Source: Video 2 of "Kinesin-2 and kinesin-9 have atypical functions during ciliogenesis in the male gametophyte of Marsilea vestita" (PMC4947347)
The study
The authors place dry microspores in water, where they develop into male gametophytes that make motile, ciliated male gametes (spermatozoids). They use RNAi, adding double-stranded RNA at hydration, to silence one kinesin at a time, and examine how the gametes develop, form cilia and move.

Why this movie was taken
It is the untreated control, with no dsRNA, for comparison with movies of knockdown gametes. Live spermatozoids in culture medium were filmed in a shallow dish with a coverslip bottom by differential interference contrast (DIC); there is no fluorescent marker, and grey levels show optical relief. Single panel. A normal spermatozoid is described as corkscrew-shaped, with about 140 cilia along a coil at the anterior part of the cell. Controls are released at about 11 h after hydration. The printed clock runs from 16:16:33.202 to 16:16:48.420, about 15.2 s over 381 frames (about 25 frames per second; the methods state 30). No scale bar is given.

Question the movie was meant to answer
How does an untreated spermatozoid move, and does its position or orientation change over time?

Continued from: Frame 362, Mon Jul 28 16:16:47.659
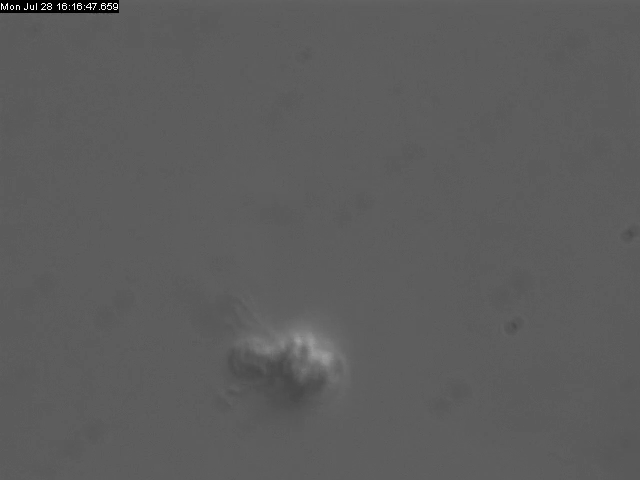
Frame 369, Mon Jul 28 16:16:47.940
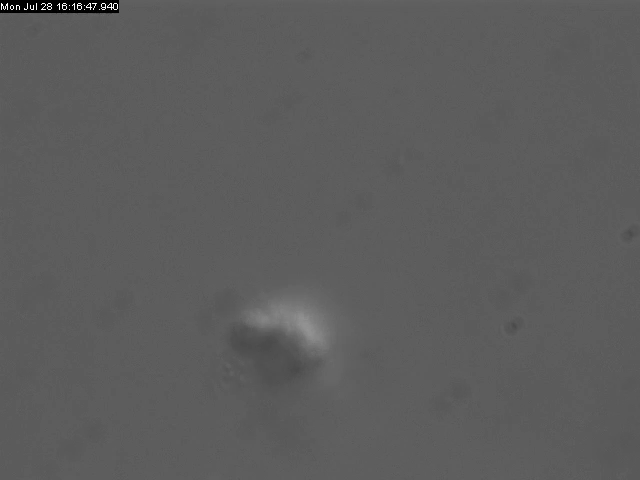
The spermatozoid keeps wobbling, and its axis swings over to the far side of level. Within about 0.16 s the vesicle leads sideways until the axis tilts about 20 degrees opposite to its earlier lean, then coil and vesicle move back together by about a fifth of the cell's length, while part of the tilt is undone. This is the same alternation of tilt and sideways step as before and covers less than half an expected turn, so it may be one side of the orbit and is not proof of drift.

The coil tip makes no forward progress. The cell looks 15 to 20% shorter at the end, but its thin vesicle wall fades as the whole cell blurs, while the plastid mass stays nearly as far from the coil tip. Lost visibility of the wall therefore explains most of the shortening; tipping of the axis in depth may add a little.

The plastids first stand out as granules, then fade with the gyres. The streaks on one flank fade, while small dots and short curved profiles reappear beside the tip on the other. They are sharper than the blurred body, so they lie at a different depth; they are probably cilia seen partly end-on, though loose particles are possible.

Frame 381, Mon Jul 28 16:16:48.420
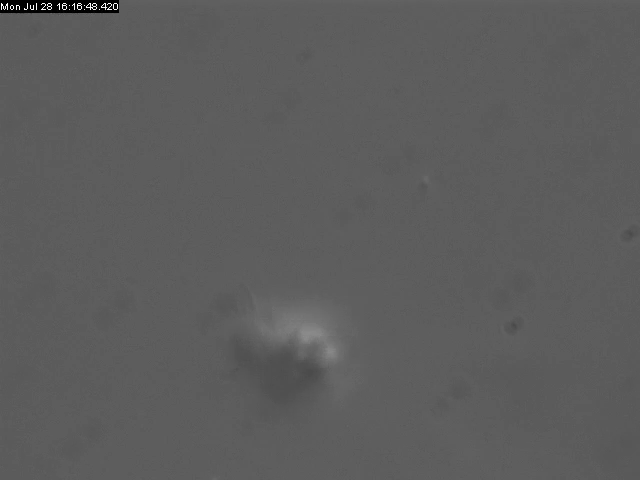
The spermatozoid completes another part of its wobble while still rolling. Its axis swings from a lean on one side of level, through level, to about 10 degrees on the other, then back to nearly 20 degrees on the first side at the end. The vesicle wall and rear edge become visible again as focus improves, so the earlier apparent shortening was at least partly a loss of contrast. Coil gyres and plastids then partly sharpen, and the coil softens before the vesicle as both blur again, so the axis probably tips with the coil leading out of focus, though refocusing is possible. The interval covers only about 0.7 of an expected turn.

The whole cell swings sideways by about a fifth of its length and ends roughly a tenth from where it began, with no clear coil-first gain. A small distant particle drifts the same way late on, so flow could contribute.

The dots beside the tip lengthen into streaks and a curved line, favouring cilia over loose particles. On the other flank, hooked filaments become near-parallel streaks that stay visible beside the blurred coil.

This control therefore ends with active turning and repeated reorientation, but without demonstrated sustained swimming; the cause of the poor advance remains unresolved.

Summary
A Marsilea spermatozoid carries its nucleus toward an egg using cilia set along an anterior coil; in motile cilia generally, dynein-driven bending supplies the force. This one already has its coil at 16:16:33.202, and still carries a posterior vesicle with refractile bodies, probably plastids. From the first second, its tilt and plastid pattern recur together, about every 0.64 s at first and about 0.70 s by the end. If each repeat is one roll, it slows from roughly 1.6 to 1.4 turns per second; rocking about the axis is not excluded, because the plastids cross the vesicle and cross back. Within a cycle the axis usually swings 20 to 30 degrees, and focus often changes with posture, so a conical wobble is the best explanation. Some blur is probably refocusing, as when a neighbouring object sharpens while the cell blurs (44.455). The gyres regain regular spacing after blurs (35.044, 40.531). Filaments beside the coil, probably cilia, change shape, but beats are unresolved. The cell ends strongly blurred at 48.420.

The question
Both change, but slowly compared with the turning. Averaged over whole turns, the cell holds its place until about 37 s, then moves sideways by about four fifths of its length by 42.3 s, returns about a third, and moves out again, ending about two thirds of a length from its start. Along its axis it slips slightly backward at first; after about 40 s it creeps coil-first by about a third of its length. Its average lean falls from about 15 to 25 degrees early to slightly past level at the end, with the largest change near 38.5 s. The control is therefore motile and reorients, but travels little in 15 s. Self-driven swimming is not proven: the fixed specks lie in the optics, so stage movement cannot be excluded, and flow or glass contact could contribute. A companion kinesin-9B knockdown, described by the authors as swimming like controls, also ends only about one cell length away. One cell cannot represent all controls.

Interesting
First, tilt recurs with the turning throughout, so off-axis thrust or lopsided cargo may be built into the cell. I am fairly sure of the coupling, less of its cause. High-speed three-dimensional tracking, with plastid positions mapped, would separate full rolls from rocking.

Second, an object approaching the coil speeds up from about 0.85 to 2 cell lengths per second (44.5 to 45.2), far faster than the cell drifts. The cilia may be pumping water past a cell held back by vesicle drag or the coverslip; this is a guess, since the object may swim or ride a current. Tracer beads, near and far from glass and before and after vesicle loss, would test it.

Third, filaments flare from the neck and reach ahead of the tip, often forming a peaked outline (38.608), and some stay visible when the body blurs (48.420). They are probably cilia or coordinated bundles at another depth, but aliasing could create their steadiness. Filming at several hundred frames per second, with fixed cells labelled for acetylated tubulin, would show whether cilia beat in waves along the coil.

